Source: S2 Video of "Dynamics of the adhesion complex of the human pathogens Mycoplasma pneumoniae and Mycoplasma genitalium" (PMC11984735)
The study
Mycoplasma pneumoniae is a wall-less bacterium that attaches to and glides on sialic-acid-coated surfaces using a membrane complex of two adhesins, P1 and P40/P90. The authors study the structure of this complex and test how antibodies against different parts of it affect attached cells.

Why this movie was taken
It is one of a set in which different antibodies are added to living cells. Here M. pneumoniae (M129 is the strain named in the methods) in a chamber slide, in SP4 medium with 3% gelatin at 37 °C, receives mouse polyclonal antiserum raised against the whole P1 ectodomain. Single panel, greyscale transmitted light on an inverted microscope (it looks like phase contrast); no fluorescent marker. Frames were taken every 0.5 s and play at 20 per second. One or more blank frames early on mark serum addition (about 50 s into observation, per the methods). The methods give 10 min of observation, but the exact span of this file is unsure. No clock or scale bar is visible in the frames seen.

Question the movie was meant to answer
How do the movement and attachment of the cells compare before and after the serum is added?

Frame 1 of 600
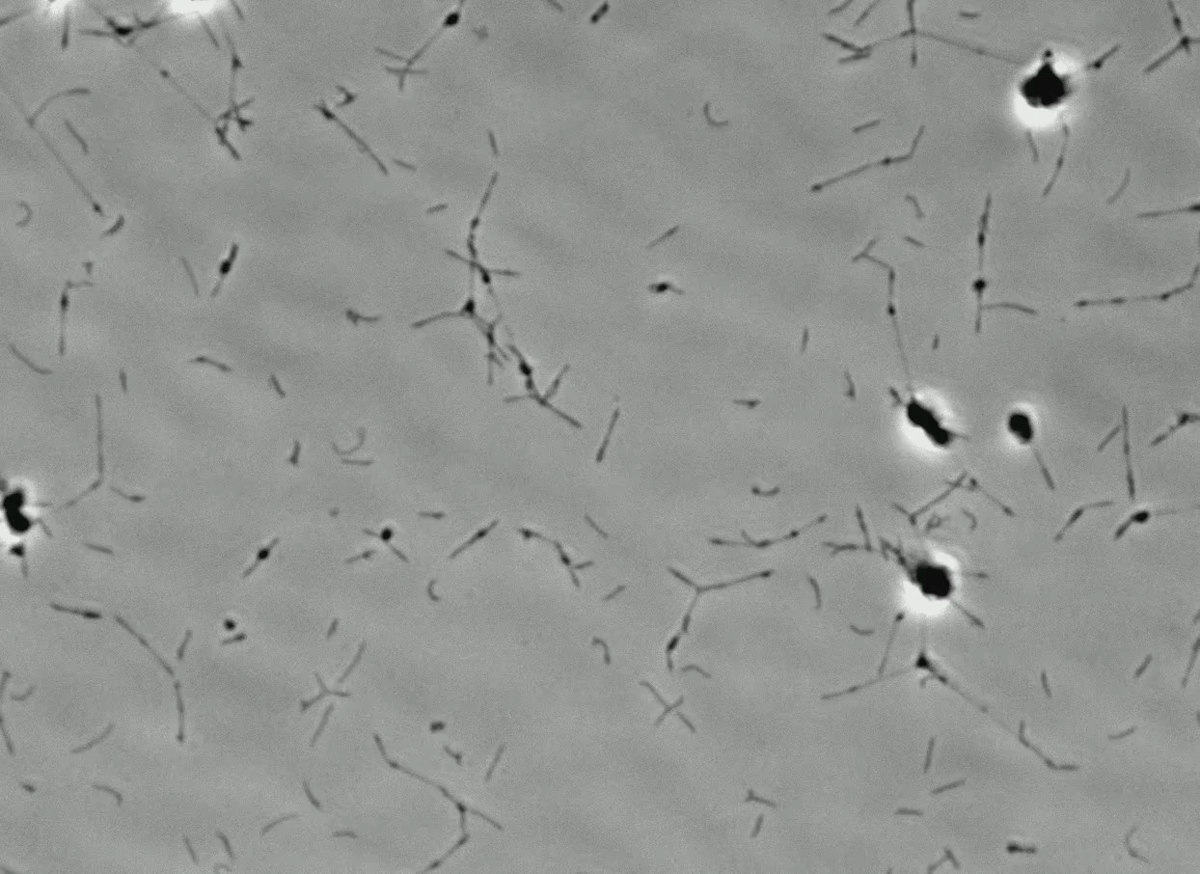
These wall-less bacteria, *Mycoplasma pneumoniae*, are attached to a surface on which they can glide. Each cell is a flexible membrane tube shaped by an internal cytoskeleton, with an attachment organelle at one pole. From other work, P1 and P40/P90 form a complex on that organelle that binds sialylated glycans, with the sialic acid pocket on P40/P90 rather than P1 (PMC7560827); here the glycans are probably on serum glycoproteins coating the glass. Gliding, organelle first at a few tenths of a micrometre per second and up to about 1 (PMC8498583, PMC4923136), is thought to need repeated cycles of binding, pulling and release, so adhesion must be both firm and reversible. The antiserum against the whole P1 ectodomain contains many antibodies that could block binding, hinder P1's movements or crosslink adhesins. It therefore tests whether P1 is needed to move, to stay attached, or both.

This is the untreated state. Many single cells lie sharply in focus as short rods or curved filaments, consistent with attachment along the glass and with a body that bends without a wall. Others form branched chains with dark nodes and thin connecting threads, probably incompletely separated daughters or cells that have met and stuck. Thick, haloed clumps are multicellular aggregates with filaments radiating from them. A still cannot show gliding or reliably identify the leading pole; the single cells will be the clearest readout of both movement and detachment.

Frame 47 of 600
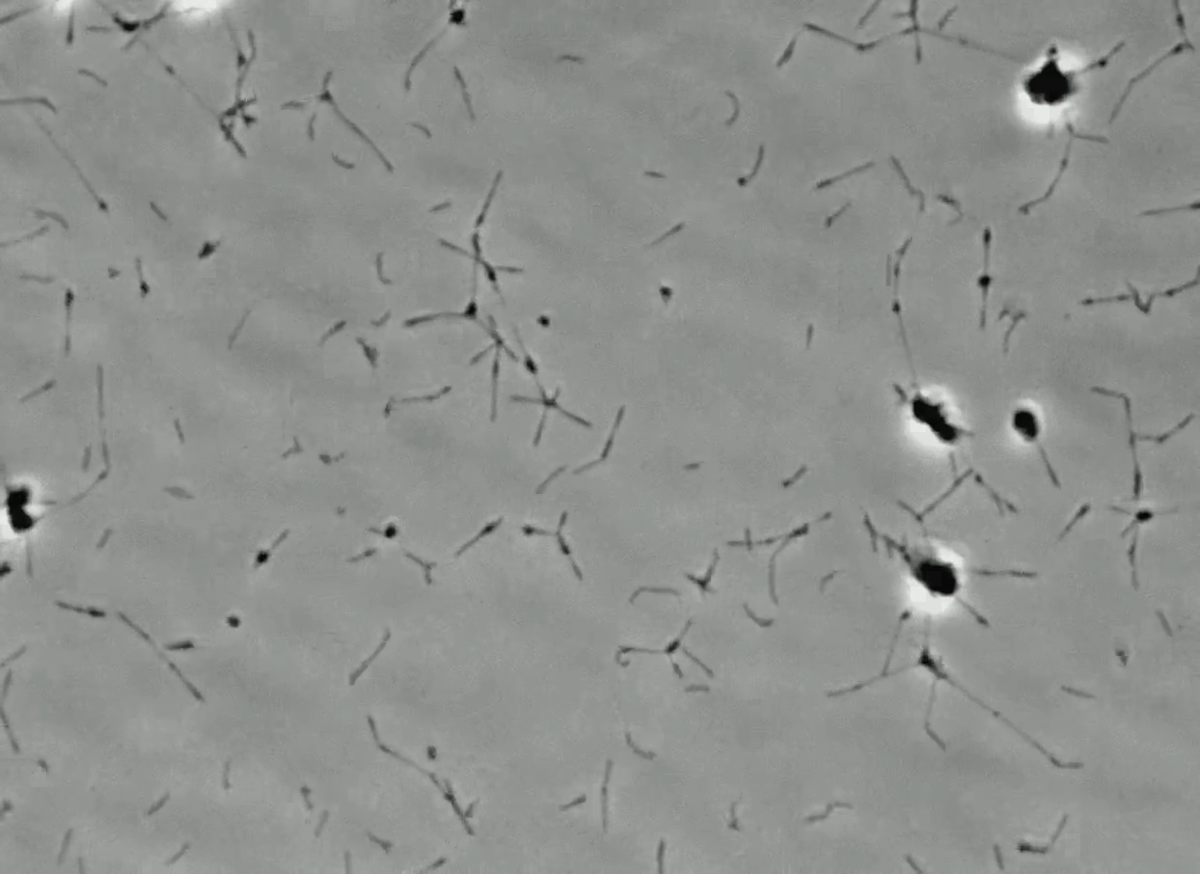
The untreated cells are gliding vigorously while staying on the surface. Over these roughly 23 s, most single cells take up new positions, yet they remain about as numerous and lie in the same focal plane as the long-lived anchored chains, so this looks like movement along the glass rather than release. P1 and P40/P90 are probably cycling rapidly between binding and letting go, allowing traction without loss of attachment.

Not every cell moves: a few rods hold their place while neighbours leave, so attachment and gliding are separable even before serum. The large aggregates also stay put, probably because many adhesion sites hold them and their cells pull in different directions.

Contacts between cells are partly reversible. Two crossed groups in the lower field disperse within seconds, and a Y-shaped chain later loses its long arm, whereas a rod extends the side of the lower aggregate. Some branched groups are therefore temporary meetings, not incompletely separated daughters. The brief overall blur is focus drift, not detachment.

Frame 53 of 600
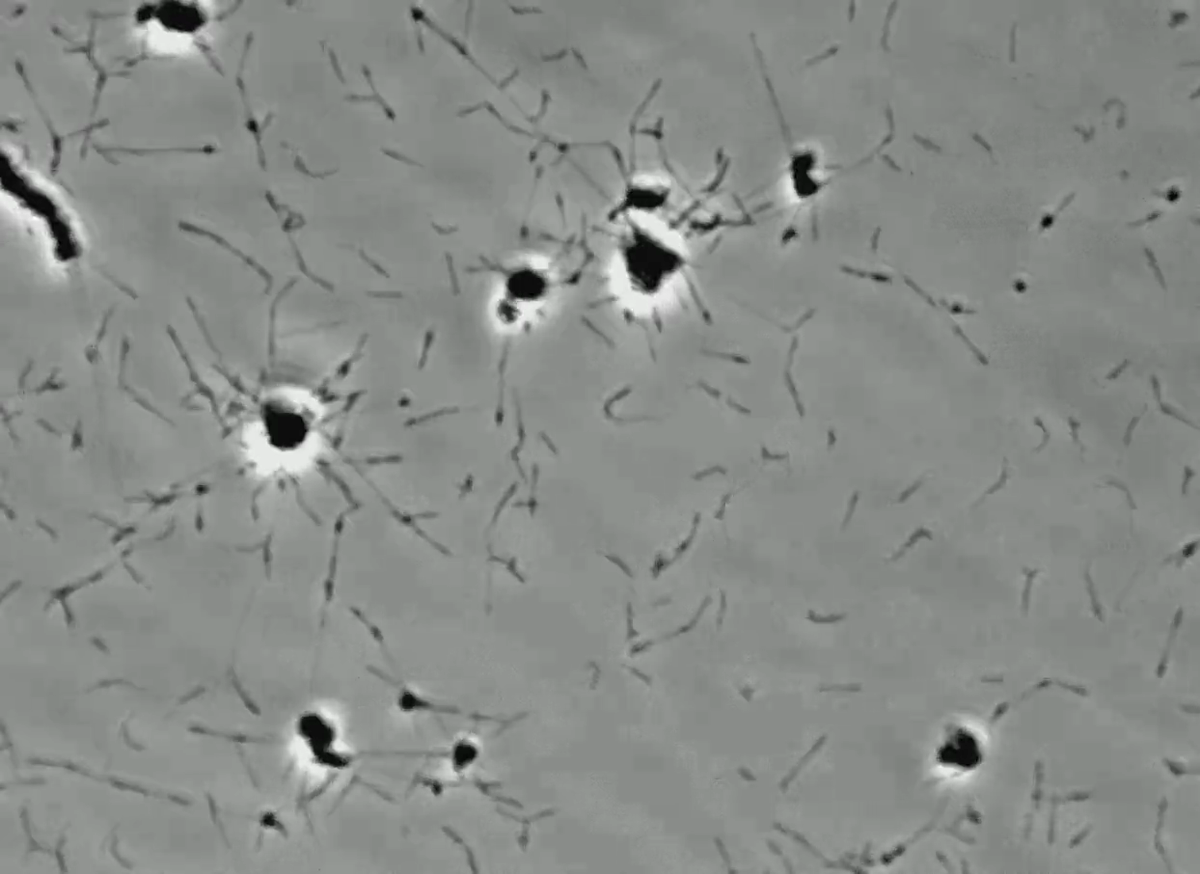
The cells have probably just met the anti-P1 serum, and the surviving landmarks show no immediate mass release. The field itself has shifted. The broken chain, its neighbouring dark nodes and the two-lobed aggregate from the lower left keep the same arrangement, now in the upper right, so these groups held on through the addition and its fluid disturbance. Single rods are still sharp and about as plentiful in that shared patch. The haloed, filament-rich aggregates elsewhere have merely come into view; they are not evidence of antibody crosslinking. The short blur and brightening came with the handling, while cells kept their places.

Many single rods in the shared patch no longer match their earlier positions, but the true gap is uncertain, so they may have glided before antibody reached them. Serum probably still has to mix through the gelatin-thickened medium and bind P1. This shifted field is therefore the early post-serum reference, and one frame cannot say whether gliding has slowed.

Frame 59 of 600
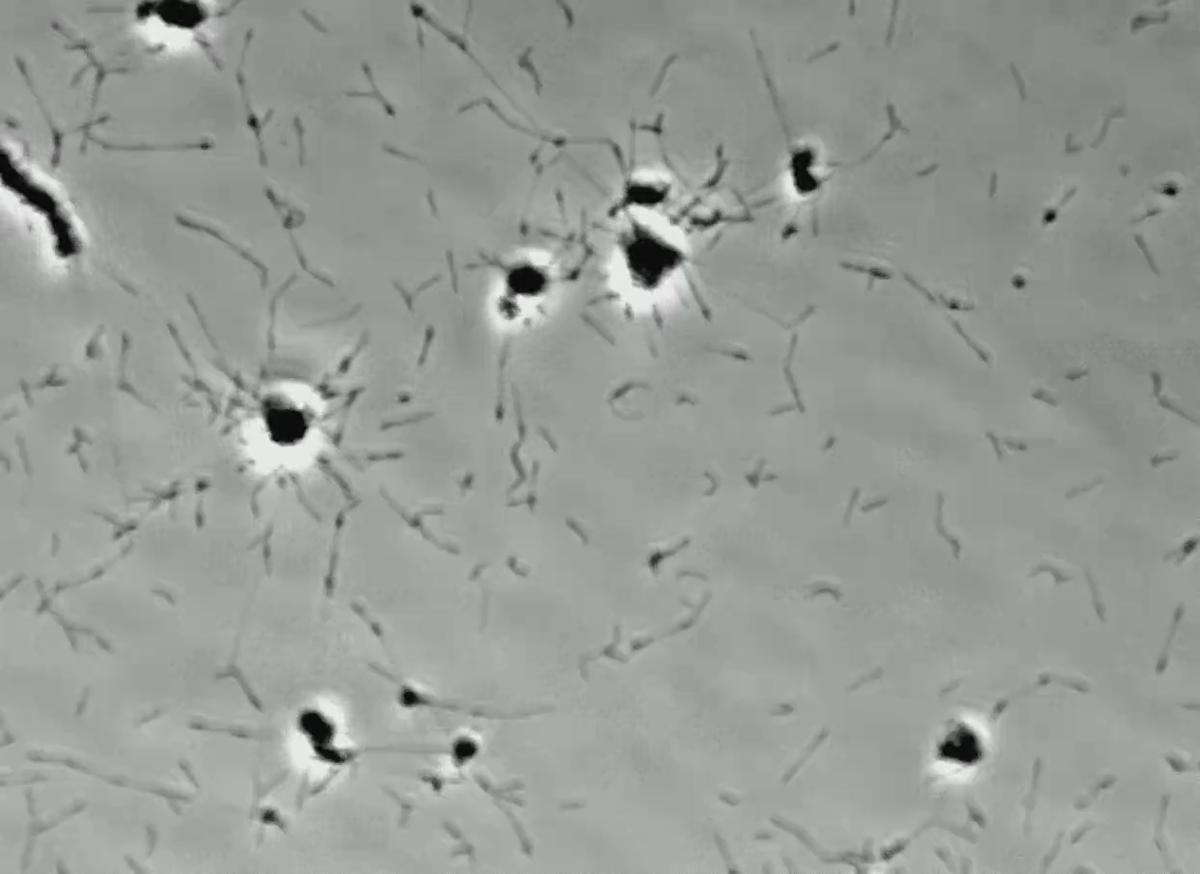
The single cells are still gliding and still attached, so in the first seconds after the serum probably arrived, enough P1 remains free to bind, pull and let go. In about 3 s many rods change place or heading by up to roughly a body length, stepping progressively in different directions and staying in focus. That is active gliding rather than a shared current or release into the medium, and it settles what the previous still could not show. Their number has not obviously fallen.

Contacts also still come apart: the crossed rods beside the lower-right clump disperse, and a rod draws away from the V-shaped group near the centre. There is no sign yet that antibody is crosslinking cells together. The large aggregates and long chains hold, with only peripheral rods shifting.

Antibody has probably not yet reached these cells in sufficient amount, or has bound too few adhesins to disturb the cycle. A mild slowing cannot be excluded over so short a time.

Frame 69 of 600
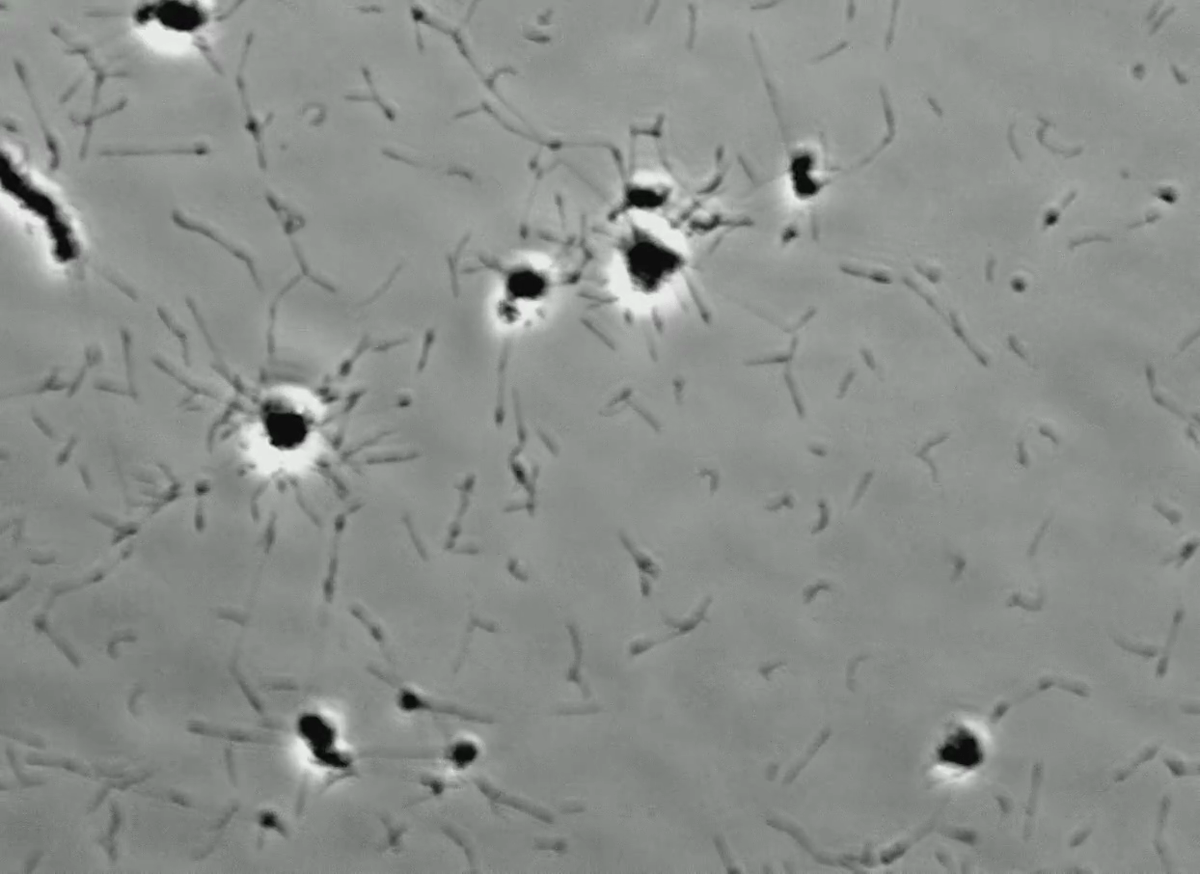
The single cells are still gliding and attached, so P1 is probably still cycling between binding and release, and the antiserum has had no clear effect. Most loose rods have changed position or heading, and their number has not obviously fallen.

Contacts still form and break. Below the large haloed aggregate on the left, a cell at the tip of a branched chain folds away, separates and glides off as a curved body, leaving the straight arm anchored. Elsewhere a rod joins the side of a bent chain, making it three-armed. Antibody is therefore not yet locking contacts together.

Several loose cells are strongly curved, and two near the centre barely shift while neighbours travel. This may be ordinary bending or pausing, since curved and stationary cells were present before serum.

One timing correction: serum near frame 50 and 600 frames for 10 min fit about 1 s per frame better, so earlier intervals may be roughly twice as long.

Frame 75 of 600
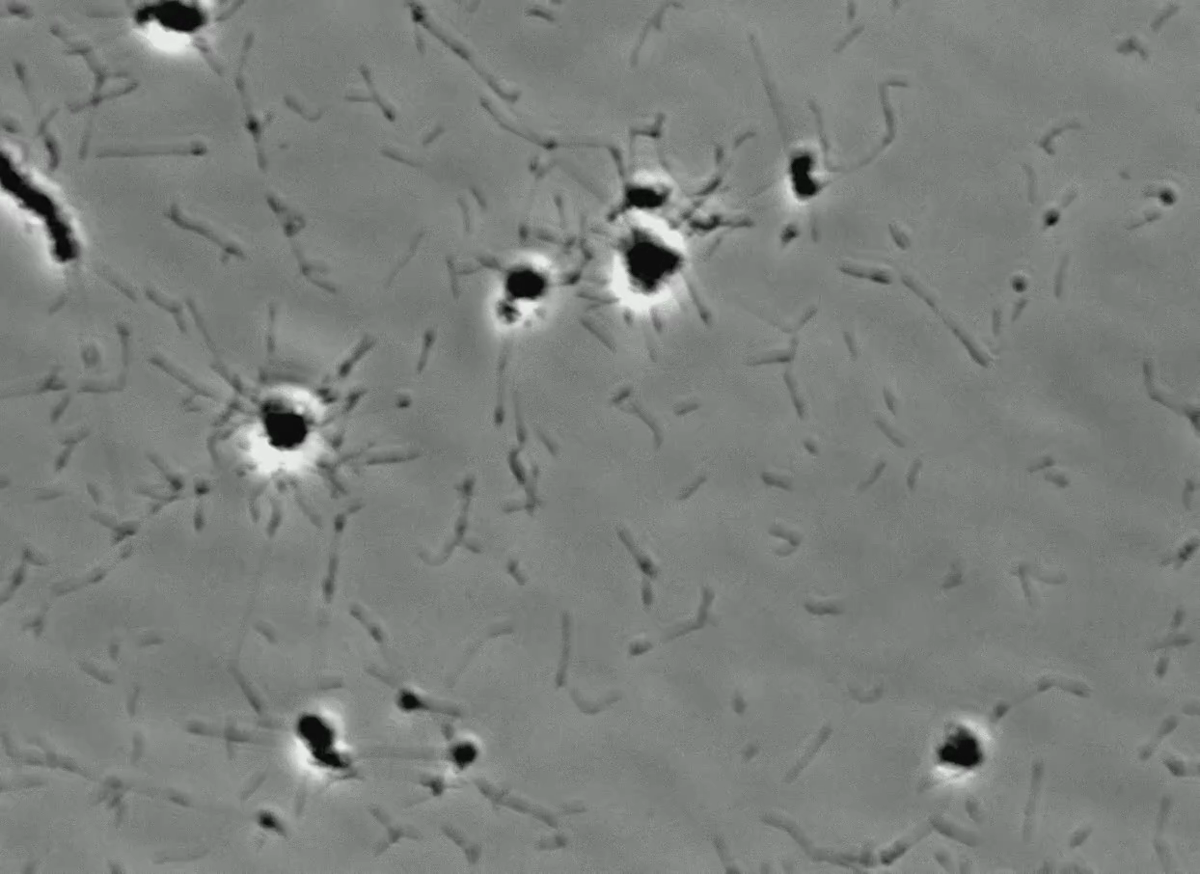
The single cells keep gliding and remain attached, so P1 is probably still taking part in binding, pulling and release, with no clear antibody effect yet. Many loose rods shift or turn over these few seconds, each in its own direction, while their number stays similar. A few, such as the straight rod left of the lower-right aggregate, hold still, as some did before serum.

Contacts form as well as break. Below the large left aggregate, the straight arm stays on the tip of its hanging thread while the rod that left it creeps farther away. Nearby, a rod bends and joins the junction of an L-shaped group. The branch linking another chain to the top of that aggregate opens, and the long chain above the central clump parts into two segments. These exchanges continue the pre-serum pattern, so they need not reflect antibody weakening adhesion, but they argue against strong crosslinking so far.

Focus is too soft by the end to say whether cell curvature has changed.

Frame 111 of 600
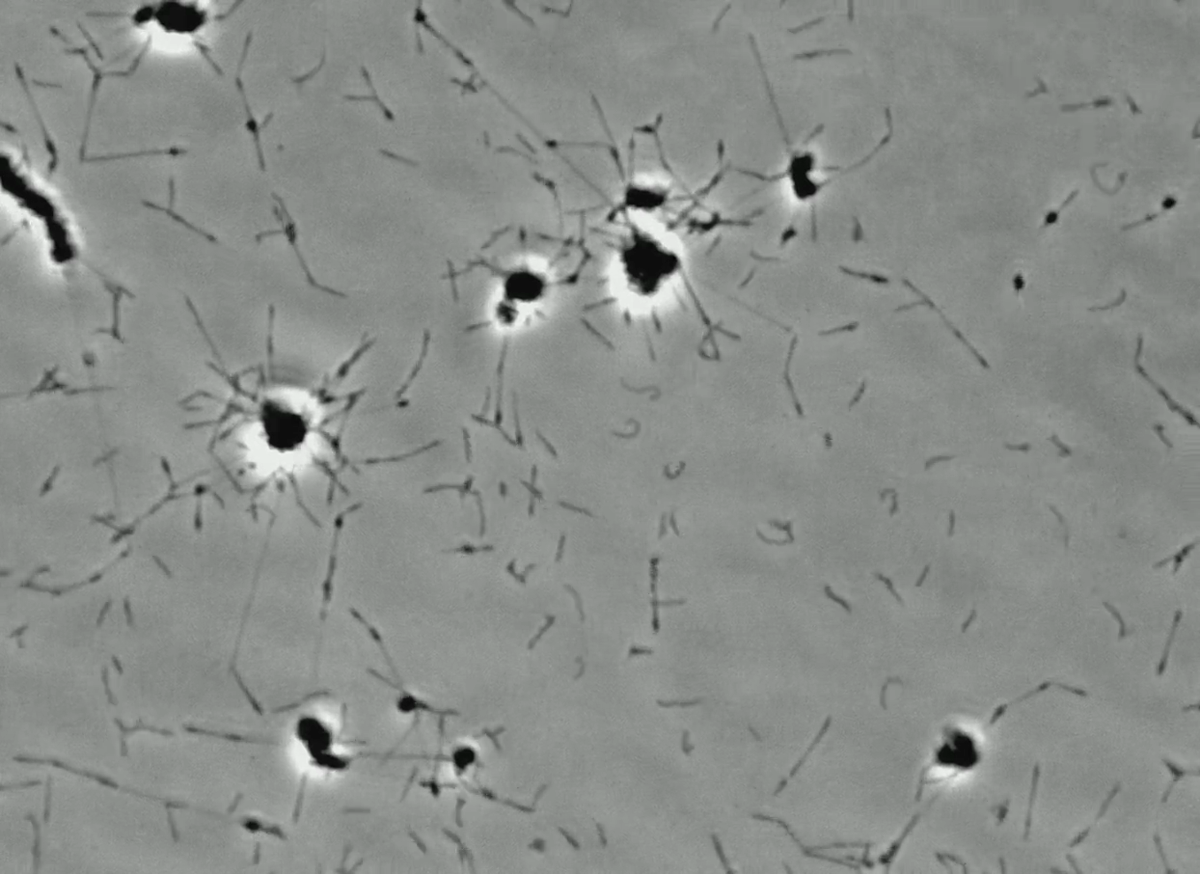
The single cells are still attached and glide nearly as vigorously as before serum: 37% of those that can be followed advance by more than about 0.3 body length in four frames, against 41% earlier, and these movers cover most of a body length. P1 must therefore still be cycling in much of the population.

Curled cells are conspicuous now that focus is sharp, but strongly bent ones are not clearly commoner than before serum. Several loose cells near the centre are hooks or nearly closed rings, and in the right-hand open area what appears to be one long rod glides straight, arches, then curls into a ring with little net travel. If antibody stops some P1 from releasing or pulling while the rest keeps working, uneven traction could bend a wall-less cell; ordinary turning would look the same.

Adhesion overall is holding: loose cells remain similarly plentiful, and aggregates and many chains stay put. Contacts remain reversible too. The Y-shaped chain right of the central clump loses its side branch late in the interval, while a rod settles against the nearby oblique chain. Antibody therefore shows no general crosslinking or mass release yet; the thinner outlines reflect sharper focus, not shrinkage.

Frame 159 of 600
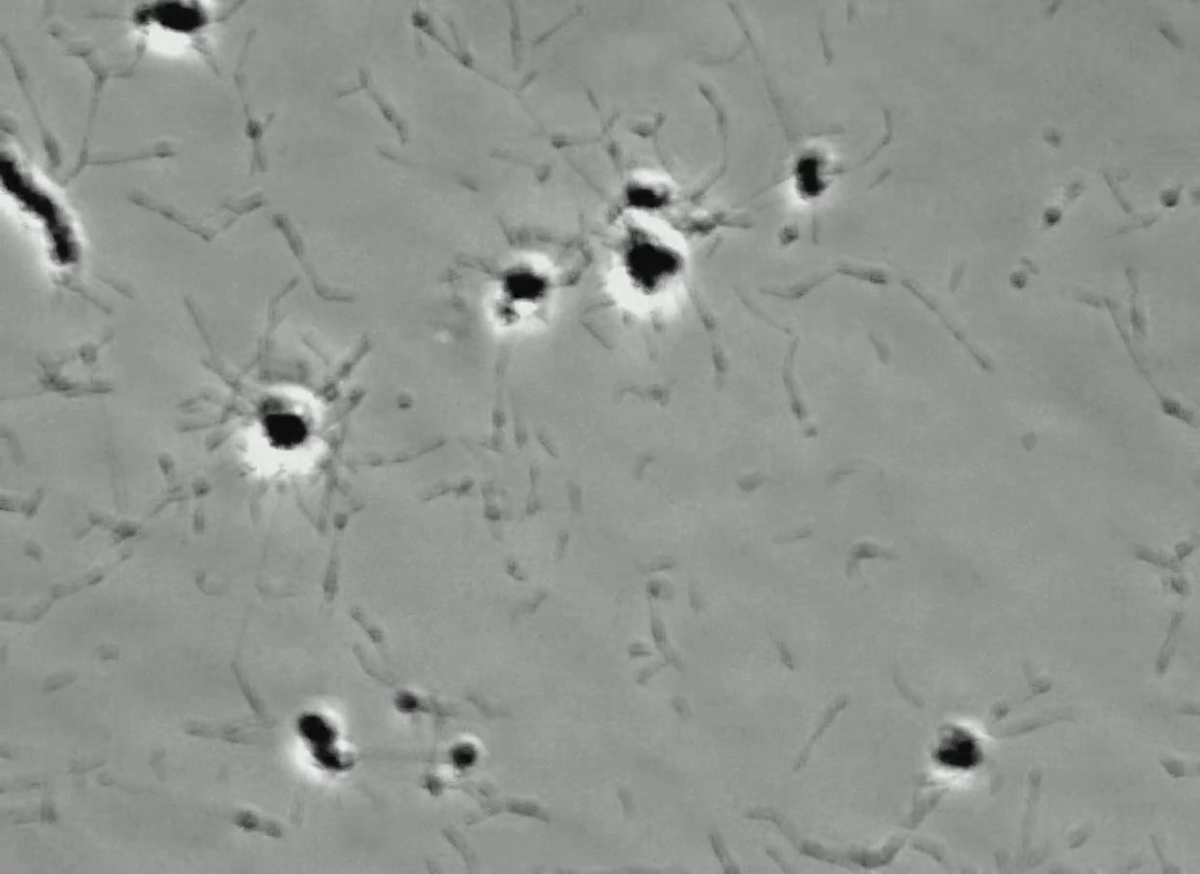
Gliding may be starting to slow while attachment holds. Of the loose cells that can be followed, 32% advance by more than about 0.3 body length in four frames, against 41% before serum, while those that move keep almost their earlier stride. Antibody may thus be parking some cells rather than slowing all of them, though the change is still small. The number of loose cells stays level; the final blur merely hides thin ones, and no cell is clearly caught lifting off. A small defocused body does drift steadily from between the upper left and central clumps toward the central clump, so it is probably suspended, but it could be a released cell or debris.

Cells keep bending: hooks and U-shapes recur below the left aggregate and in the right-hand open area. Uneven traction or ordinary turning could explain them. Rods leave the long chain at the lower left, where a fine filament remains, so these contacts still let go.

Aggregates and many anchored chains hold, probably through many shared attachments. Contacts still form: a curved segment extends the chain right of the central clump. General crosslinking therefore remains unsupported.

